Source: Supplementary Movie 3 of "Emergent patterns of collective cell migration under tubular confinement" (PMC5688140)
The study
The authors make straight circular channels (microtubes, 25–250 µm in diameter, about 1 mm long) in the transparent silicone PDMS, coat them inside with fibronectin, place one opening in front of a sheet of epithelial cells, and film how the cells behave in tubes of different diameter.

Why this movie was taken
It gives a three-dimensional view of cells in a 100 µm microtube, with single cells made detectable by their nuclei. The cells are MDCK (dog kidney epithelium) stably expressing histone H1-GFP, so each green object is a nucleus; cell bodies, cell borders and the tube wall are not labelled. No drug treatment is mentioned. There is one panel, a 3D reconstruction from confocal z-stacks (1–2 µm steps covering the whole tube). The methods give one stack every 10 min for 12–24 h in general; the exact timing of this movie is not stated, and no clock or scale bar is visible in the two frames checked. It is not stated whether the viewpoint is fixed.

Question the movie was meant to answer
How are the cells arranged in the tube in three dimensions, and how do their positions change over time?

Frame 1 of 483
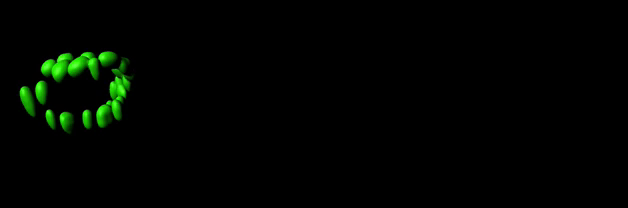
MDCK cells are kidney epithelial cells that normally line tubules as a single sheet, held together by E-cadherin junctions and gripping matrix through integrins. Offered free surface, such a sheet typically advances collectively: front cells extend lamellipodia, followers crawl and stay coupled to them, and division adds cells. Here the free surface is the fibronectin-coated inside of a 100 µm tube, so the sheet must also bend around a closed circumference. The experiment asks whether the cells stay on that wall or fill the core, and how they advance along it. Histone H1-GFP binds chromatin, so we follow nuclei only; bodies, protrusions and junctions must be inferred.

At the start, the epithelium has colonised only a short stretch of tube, probably just inside the opening. Some two dozen nuclei form a ring that already runs all the way around a core with no nuclei, which fits a single layer of cells attached to the wall around an open lumen. The view is oblique, so the far wall lies on the advancing side of the ring and the near wall on the rear side. The ring is only about one to three nuclei deep along the tube, and no nuclei lie ahead of it. Nuclei of cells spread on a wall should lie flat, yet those on the floor stand about twice as tall as they are wide, so poor axial resolution probably stretches them and shape is a weak guide here. One frame cannot yet show migration.

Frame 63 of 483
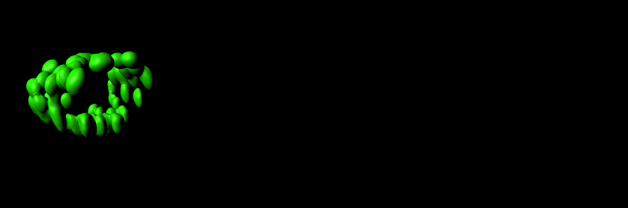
The epithelium is now filling in its short sleeve of wall more than it is extending it. Nuclei roughly double, to about four or five dozen. They crowd first on the viewer's side of the tube, early in the interval, then along the sparse floor, where a few separated nuclei become a nearly continuous row. That order fits followers entering from the sheet outside and spreading over bare fibronectin, sooner on one sector of the wall than on another. Division probably contributes, but I cannot identify a mitosis here, and touching nuclei fuse in the rendering, so counts are approximate.

The front gains only about one or two nuclear lengths along the tube, unevenly around the circumference. Neighbouring nuclei shift together but also exchange positions, as in a cohesive yet fluid sheet. The core remains free of nuclei, strengthening the case for a wall-attached layer around a lumen. Some of the crowded nuclei now cover part of the lumen; they are larger and continuous with the viewer's side of the ring, which fits cells on the near wall and not a second layer.

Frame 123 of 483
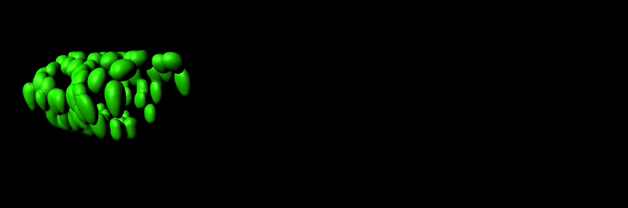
The epithelium now extends along the tube as well as filling in. Its leading nuclei on the upper and far wall advance roughly two nuclear lengths, mostly in the second half of the interval, while the rear stays populated near the presumed opening. The sleeve therefore lengthens by about a third instead of sliding forward as a ring, which implies a continuing supply of cells, from entry, division or both.

Nuclei on the viewer's side also move down the tube, forming a band from roof to floor that increasingly hides the lumen. Their smooth continuity with the ring favours near-wall cells over a plug or second layer, strengthening the earlier reading.

Leading nuclei are more widely spaced than followers, as expected where front cells spread over free fibronectin and probably pull through lamellipodia. The gaps do not show detachment, because cell bodies are unlabelled. The lower wall lags, so the front advances unevenly around the circumference.

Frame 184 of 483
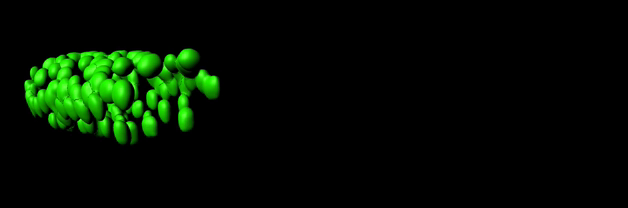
The epithelium keeps lengthening its sleeve, but different sectors of the wall advance at different times. The floor moves first, its leading nuclei gaining about a nuclear length and then nearly halting, while the front on the roof and far wall barely progresses. That front then gains roughly two nuclear lengths. One nucleus in the leading far-wall group shifts downward as much as forward, so cells also move around the circumference into bare wall, narrowing the floor's earlier lag.

On the viewer's side the layer mainly becomes denser; its edge advances by only about half a nuclear width, the smallest gain of any sector. That edge looks far behind the others, but the tube is seen obliquely, and a front level around the circumference would look much the same, so slow advance here does not yet mean a real lag. Beyond the edge the far wall is still visible across an empty core, which supports a wall-attached layer rather than a plug. The alternating advances suggest that front cells probably pull locally, with junctions transmitting tension unevenly while followers fill in behind. Some paired nuclei appear near the front, but fused surfaces prevent me from calling them divisions.

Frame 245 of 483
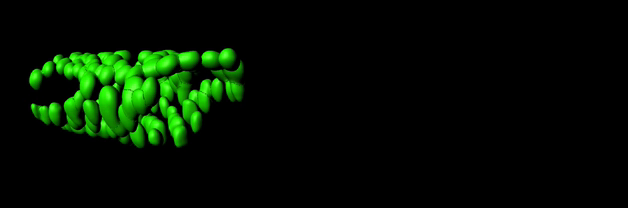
The epithelium's roof and far-wall cells now pull ahead while its floor cells regroup, so the front becomes slanted. After a pause, the roof leaders gain about two nuclear lengths in a mid-interval burst, then slow; the far-wall leaders follow. The floor edge makes no net gain, reversing its earlier catch-up. Instead, floor nuclei crowd into a tight cluster behind a gap-free edge of bare wall, then loosen into oblique files joining the far-wall front. This looks like neighbour rearrangement, probably with local changes in traction and junctional tension; division could add nuclei, but none is identifiable.

Near-wall cells also shift forward by roughly a nuclear length, while a nucleus-free gap opens behind them near the presumed entrance. Advance there has outpaced local replacement, so follower supply is not uniform around the wall; spread cells may still cover the gap. No nuclei appear in the core exposed through it, again favouring a wall-attached layer around a lumen.

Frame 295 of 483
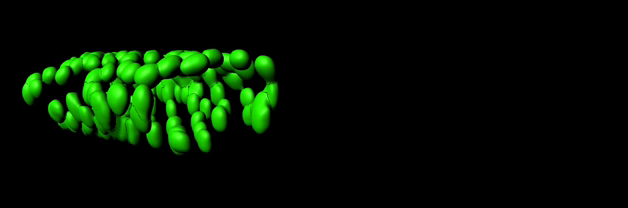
The epithelium's leading cells now spread around the tube as well as along it. The roof and far-wall front gains about one and a half nuclear lengths, mostly early, then slows. As it slows, the leading far-wall nuclei descend toward the floor, most strongly at the end, so the front forms a downward-curving arc. Leaders probably steer protrusions onto bare fibronectin beside them, while junctions keep them coupled.

Floor cells resume their advance by roughly a nuclear length, and their followers string into files. A nucleus-free gap opens between these files and the far-wall leaders, probably bridged by stretched cell bodies, though detachment cannot be excluded.

The near-wall edge stalls. Some nuclei reappear in the rear gap noted earlier, but the lower rear margin moves forward without full replacement, so supply remains uneven. The core stays nucleus-free despite this rearrangement, still favouring a wall-attached layer. I cannot identify a division.

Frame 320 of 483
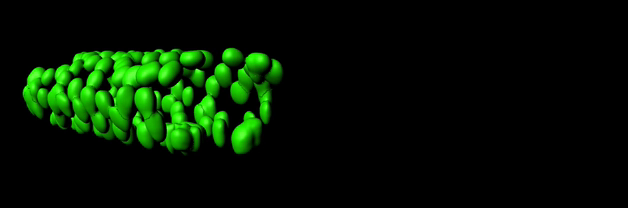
The epithelium barely lengthens now; its cells mainly redistribute around and behind the front. Roof leaders gain roughly a nuclear length, while leading far-wall nuclei keep descending until they reach floor level, about halfway through the interval. Nuclei in the next file follow the same course, so leaders and followers probably steer into bare wall beside them. The resulting chain from roof to floor borders a nucleus-free patch, probably spanned by stretched cells still joined by junctions.

A roof follower shifts about a nuclear length back toward the entrance as the leaders advance, opening a gap between them. Floor followers also bunch into a cluster. Unequal traction and tension could produce both, as could local crowding.

The near-wall gap close to the entrance closes, mostly in the second half, with several nuclei filling it. Follower supply there was therefore delayed, not lost; entry, rearrangement and division could all contribute. The core still appears open, and fused surfaces prevent identification of mitoses.

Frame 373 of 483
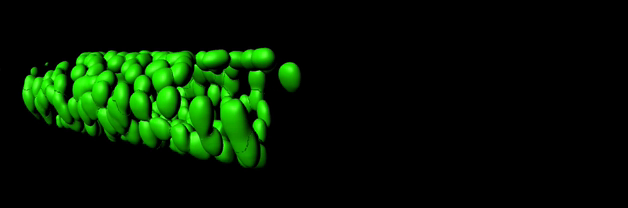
The epithelium's floor leaders now climb onto the viewer's side of the tube, and that sector overtakes the rest of the front while the sleeve gains little overall length. The large floor leader, which had come down from the far wall, first shows as two nuclei side by side on the floor. Its second lobe emerges within a few time points and a seam then opens; a neighbour being uncovered or a division could both look like this. From about mid-interval one nucleus of the pair rises over the near wall, and by the end the two stand one above the other, bridging floor and near wall. These front cells have therefore travelled around the circumference, from far wall to floor to near wall, probably by steering onto bare wall beside them. Fusing surfaces make the pair's identity likely, not certain.

Near-wall followers advance about two nuclear lengths, mainly in the second half. In this oblique view a level front would show its near edge well behind its far edge, so the near wall is now ahead, not merely level. Followers also populate the sparse far wall and close the roof gap noted earlier. The leading roof nucleus gains little until the end, then moves ahead by less than a nuclear length and separates visibly from its followers; its cell may be stretching a junction or detaching. Gaps still show far-wall nuclei, consistent with an open lumen.

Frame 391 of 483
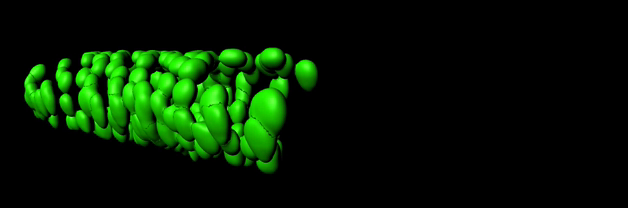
The epithelium now advances on several sides at once, with the viewer's side clearly ahead. Movement is slow at first, then faster. The leading near-wall pair gains more than a nuclear length and keeps climbing away from the floor, continuing its course around the tube, while roof and floor cells gain about half as much or less. Such overlap in time could mean that junctions are passing tension between sectors, though independent crawling would look the same. The isolated roof leader also advances, but its followers keep pace and its gap hardly widens, making a stretched connection somewhat more likely than detachment.

Behind them, follower supply lags again: the rear margin stays put while nucleus-free gaps open between successive files near the entrance, so the layer thins there. The files run around the circumference, which may reflect real alignment, but axial blur could exaggerate it.

The tall near-wall surfaces resolve more clearly into stacked parts with shifting seams, supporting neighbouring nuclei rather than one stretched nucleus. Far-wall nuclei still show through gaps, consistent with an open lumen.

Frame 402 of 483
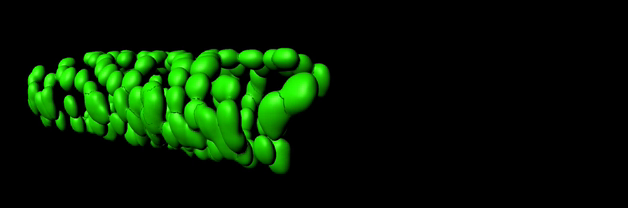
The epithelium's leaders on the viewer's side now steer around the tube toward the roof as they advance. The upper nucleus of the leading near-wall pair gains nearly a nuclear length along the tube and climbs, fastest at first, while the lower one climbs more than it advances. The seam between them turns from oblique to almost upright, as expected if two neighbours slide past each other.

The roof leader and its followers move forward more steadily by about half a nuclear length, and the near-wall pair comes to overlap the leader. That view suggests the once-isolated leader is rejoining the front, making detachment less likely, though overlap in projection does not prove contact.

The floor leader advances early and then stalls, and a follower closes in behind it. Near-wall followers lag, opening a nucleus-free patch behind the pair, probably spanned by stretched cells. Far-wall nuclei show across it, still favouring an open lumen. Just behind, two touching nuclei separate, more likely neighbours than daughters. The rear margin barely moves and stays sparse.

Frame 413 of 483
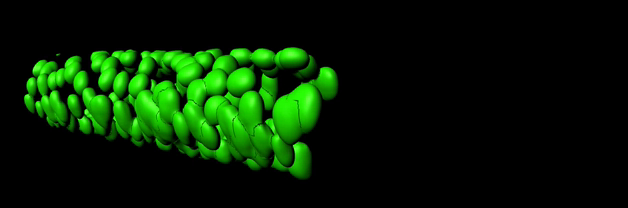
The epithelium's followers now catch up, and supply from the entrance resumes. Near-wall followers advance about a nuclear length and fill most of the nucleus-free patch behind the leading pair, while additional nuclei appear at the rear margin, mostly in the second half, repopulating the thinned layer. Entry from the outside sheet is the likeliest source, though division could add some.

The near-wall leaders do not keep climbing as noted before. The upper nucleus descends and slips back slightly beside its partner, and both then move forward late in the interval. Probably junctional tension or a shift in protrusion direction redirected it. The floor leader gains more than a nuclear length and its follower keeps pace; the roof leader gains about half.

One long, bent near-wall surface resolves into two parts with a seam. Its earlier bend suggests stacked neighbours, but without condensed chromatin to see, division cannot be excluded. The far wall is increasingly hidden, so these views test the open lumen less well.

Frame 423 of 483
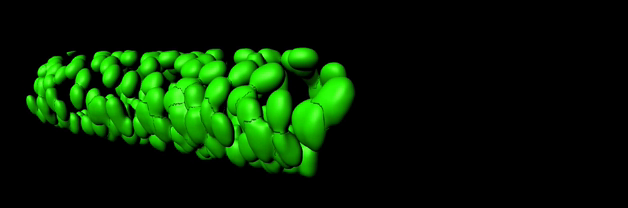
The epithelium's front now advances mainly on the viewer's side, where the leading near-wall pair starts to pull apart. Its upper nucleus gains about one nuclear width, in an early and a late step, and resumes climbing, so its earlier descent was temporary. It overtakes the roof leader in this view. The lower nucleus advances less and slips slightly toward the floor, and the seam between them shortens and tilts. The neighbours probably pull in diverging directions around the wall while junctions still link them.

Near-wall followers outpace the lower leader, steadily gaining nearly a nuclear width and closing up behind it. The roof leader gains a little early, then slows, and the floor leader nearly halts, so the sectors are again out of step.

At the rear margin, upper nuclei crowd together while nucleus-free gaps persist just ahead, so resupply remains uneven. Far-wall nuclei reappear through a widening opening behind the leading pair, again favouring an open lumen. No division is identifiable.

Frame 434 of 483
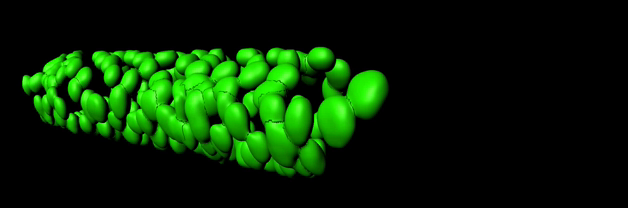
The epithelium's leading near-wall cells stretch apart and then close up again while both keep advancing, so the separation noted last time was probably elastic, not a break. The upper nucleus gains most of a nuclear length fairly steadily. Its lower partner steps forward, nearly pauses until their contact shrinks to a point, then surges and restores a broad seam. A junction pulling the trailing cell forward would explain this, though its own renewed crawling is equally possible.

The roof leader hardly moves, but its follower gains over half a nuclear length and comes to overlap it. A near-wall follower likewise draws level with the slow floor leader, so gains at the front pass between cells. Perspective probably exaggerates the near-wall lead.

At the entrance, one nucleus appears at the margin and shifts inward before another appears behind it, favouring entry from the outside sheet over division. Gaps still persist just ahead of them. Far-wall nuclei remain visible behind the leading pair, consistent with an open lumen.

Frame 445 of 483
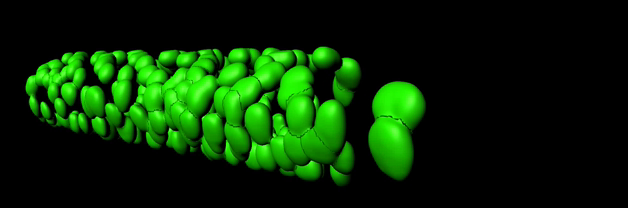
The epithelium's leading near-wall pair now breaks ahead of its followers. The upper cell first slips back slightly while the lower one advances; then both move forward together and surge at the end. The lower nucleus gains well over a nuclear width, draws nearly level with its partner and shifts toward the floor, so their broad seam turns from steep to nearly level. The pair probably swings to lie side by side around the wall, each cell facing bare fibronectin.

Near-wall followers and the floor leader advance steadily, each by about one nuclear width, but cannot match the late surge. A nucleus-free gap nearly a nuclear width wide therefore opens. Stretched bodies could span that distance, so detachment is possible but unproven, and perspective probably enlarges it. The roof leader barely moves, while a far-wall neighbour extends farther past it.

At the entrance, nuclei shift inward and spread around the rim, though gaps persist just ahead. No division is identifiable.

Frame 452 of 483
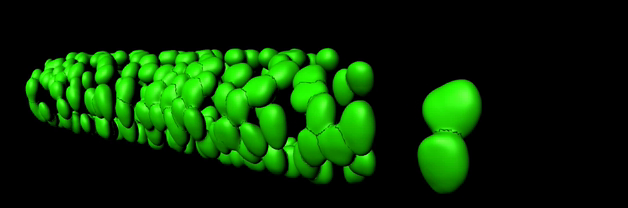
The epithelium's leading near-wall pair keeps running ahead as a two-cell group, and its detachment from the sheet now looks more likely. Both nuclei gain about one nuclear width, at a steady pace. Near-wall followers cover roughly half that distance, so the nucleus-free gap nearly doubles. Perspective enlarges the leading pair but cannot account for all of that widening. A long stretched tether remains possible, since cell bodies are unlabelled.

The pair's nuclei also move slightly apart around the wall, the lower one toward the floor, and their broad contact narrows, as in the earlier stretch. Their junction probably holds while each cell pulls toward free fibronectin.

The followers just behind advance as a compact block that keeps its neighbour arrangement, suggesting firm mutual coupling. They pull level with the slower roof and floor leaders and outpace the cells behind, opening a second nucleus-free patch. Some fused surfaces resolve into separate nuclei, but none can be called a division. The entrance rim remains sparse.

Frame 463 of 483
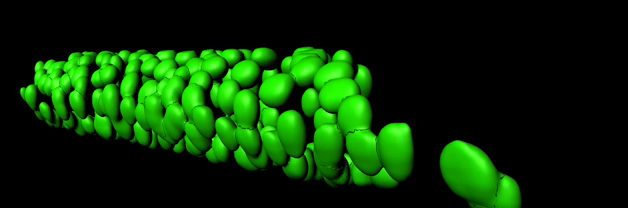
The epithelium's leading near-wall pair now turns around the tube toward the floor, and the cells behind begin to catch up. The pair drops by roughly a nuclear length, mostly early, while hardly advancing; then it travels obliquely down the tube and partly leaves the view. Its nuclei reshuffle into an oblique arrangement, but the fused surface hides which one leads. Probably both cells redirected protrusions onto bare wall while their junction held.

Near-wall front followers gain about a nuclear width steadily, as a coupled block. The nucleus-free gap to the pair therefore shrinks by over a third, then stops closing as the pair speeds up. This weakens my earlier leaning toward detachment: a tether remains plausible, although the turn alone could narrow the gap.

The block passes the floor leader and begins to hide the nearly stationary roof leader. Cells behind it lag, keeping an opening through which far-wall nuclei still show. Late on, another nucleus appears at the entrance margin, suggesting renewed entry.

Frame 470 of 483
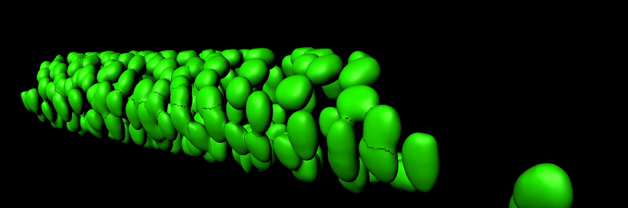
The epithelium's leading pair breaks away again, so the cells behind were catching up only temporarily. The pair drops slightly toward the floor early, then travels mainly along the tube and speeds up. The near-wall front followers gain less than a nuclear width, and the nucleus-free gap more than doubles, mostly in the second half. This revives the case for detachment, but perspective exaggerates the distance, and a thin, stretched tether would be unlabelled. Most of the pair has left the view, so its order and contact can no longer be judged.

The followers' block also begins to loosen. Its foremost nucleus edges away from the stacked neighbours behind it, uncovering floor nuclei, probably because the front cell crawls faster than their junctions can draw them along. Roof cells beside the block advance by a similar amount, while the cells behind move less.

Near the entrance, small gaps close while the rear margin stays put, which fits rearrangement or modest entry. No division is identifiable.

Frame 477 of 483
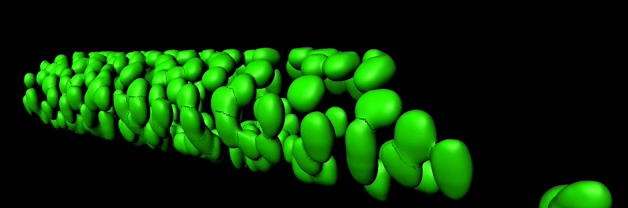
The epithelium's front block now keeps pace with the breakaway pair. Its foremost near-wall nucleus gains nearly one nuclear width steadily, while the pair slows and drifts further toward the floor, so the gap between them stops widening. A detached pair can still slow down, so this does not show a tether. As the pair tilts, its second nucleus becomes visible behind the first, indicating the two cells are still travelling together.

Within the block, the upper stacked nucleus outruns its lower partner and comes to touch the foremost one, so the loosening I noted there was temporary. It parts instead from the nucleus behind it, next to the roof, which keeps its broad contact with an elongated near-wall neighbour. Leaders therefore probably exchange neighbours as their tractions differ.

Roof leaders gain only about half as much. Behind the block, openings persist onto deeper nuclei, consistent with an open lumen. Late on, another nucleus appears at the entrance margin, favouring renewed entry over division.

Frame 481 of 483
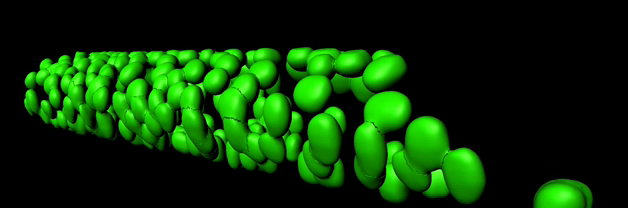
The epithelium's breakaway pair stops gaining ground, and the front behind it closes in, although this interval holds only one new time point, so a lasting reversal is not shown. The pair's outline shifts back toward the sheet while the foremost near-wall nucleus advances about a third of a nuclear width, so the gap narrows by roughly a quarter. Recoil along a stretched tether could explain this, but so could the pair turning around the wall. Its nuclei now overlap almost in line, so their order is unclear.

Roof and near-wall leaders advance by similar amounts while keeping their contacts, which may reflect mechanical coupling. Nuclei emerging beneath and behind the elongated near-wall nucleus are probably neighbours uncovered by this movement, not daughters.

The rear margin barely moves. Overall, the short ring has become a long sleeve of nuclei, dense near the entrance and sparse at the front. Deeper nuclei still show through its openings, consistent with a wall-attached layer around a lumen, though the crowded rear hides its core.

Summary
MDCK cells invade the tube as an epithelial sheet wrapped around its fibronectin-coated wall. Front cells probably pull on bare wall while junctions couple them to followers; these forces are inferred, as H1-GFP shows only nuclei. Times are frame numbers because the real interval is unstated. The file holds 136 distinct volumes, each repeated for three or four frames; at one stack every 10 min they would span about 22 h.

At frame 1, about two dozen nuclei already ring an empty core. By frame 63 the count roughly doubles, mostly by filling in the ring, first on the viewer's side. From 63 to 320 the sleeve lengthens in bursts, with roof, far-wall and floor sectors taking turns. Leaders also travel around the circumference: a leading far-wall group descends to the floor by about 309, and a pair of floor leaders continuous with it climbs onto the near wall by 373, where that sector overtakes the rest. Followers repeatedly thin and refill near the entrance, fitting uneven entry from outside, with division possible but never identified. From about 434 the leading near-wall pair runs ahead, then turns back toward the floor; its gap to the sheet widens, narrows, widens again and finally narrows slightly. By 481 the layer is a long sleeve, dense behind and sparse in front.

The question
The movie answers it partly. Arrangement is clearest early: frames 1 and 63 show nuclei around an empty core, and frames 184, 295 and 402 show far-wall nuclei through openings. This supports one wall-attached layer around a lumen. By 452–481 the dense rear hides its core, so a local second layer there cannot be excluded; a cross-section would settle it. In hollow alginate tubes, MDCK monolayers also line the inner wall but can later detach from it through their own contraction (PMC6398478).

Changes in position are clear qualitatively. Cells advance along the tube, move around its wall, exchange neighbours and fill gaps (frames 184–402, 402–481). Speeds and individual lineages are not established: timing and scale are missing, perspective enlarges near nuclei, touching nuclei fuse, and the oblique view makes the near-wall front look further back than it is.

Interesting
First, two cells lead together well ahead of the sheet (445–481), keeping close company while turning around the wall. They may have detached as a pair or remain on a thin tether. I am confident of the gap, but not of detachment. Membrane and E-cadherin labels would show any bridge; cutting it by laser should produce recoil.

Second, the leading cells appear to follow the tube's circumference: far wall (245–295), floor (302–341), near wall (359–402), then back toward the floor (452–463). The path is continuous from one time point to the next, but fused surfaces could hide an exchange of cells, and one tube cannot show a preferred direction. Front sectors also advance out of step, as the ragged front of another 100 µm tube does (Supplementary Movie 2). Tracking nuclei in many tubes would test both; the paper also filmed α-catenin-depleted cells in such a tube (Supplementary Movie 7), where the same tracking could show what junctions contribute.

Third, many nuclei and files of nuclei seem to run around the circumference rather than along the tube (295, 391, 481). For single nuclei this is probably largely blur, since floor nuclei also stand about twice as tall as wide, away from the wall they should lie flat on. Files of separate nuclei are harder to explain that way, but confidence is low. Imaging the same tube at two orientations, with actin labelled and several diameters compared, would separate these explanations.

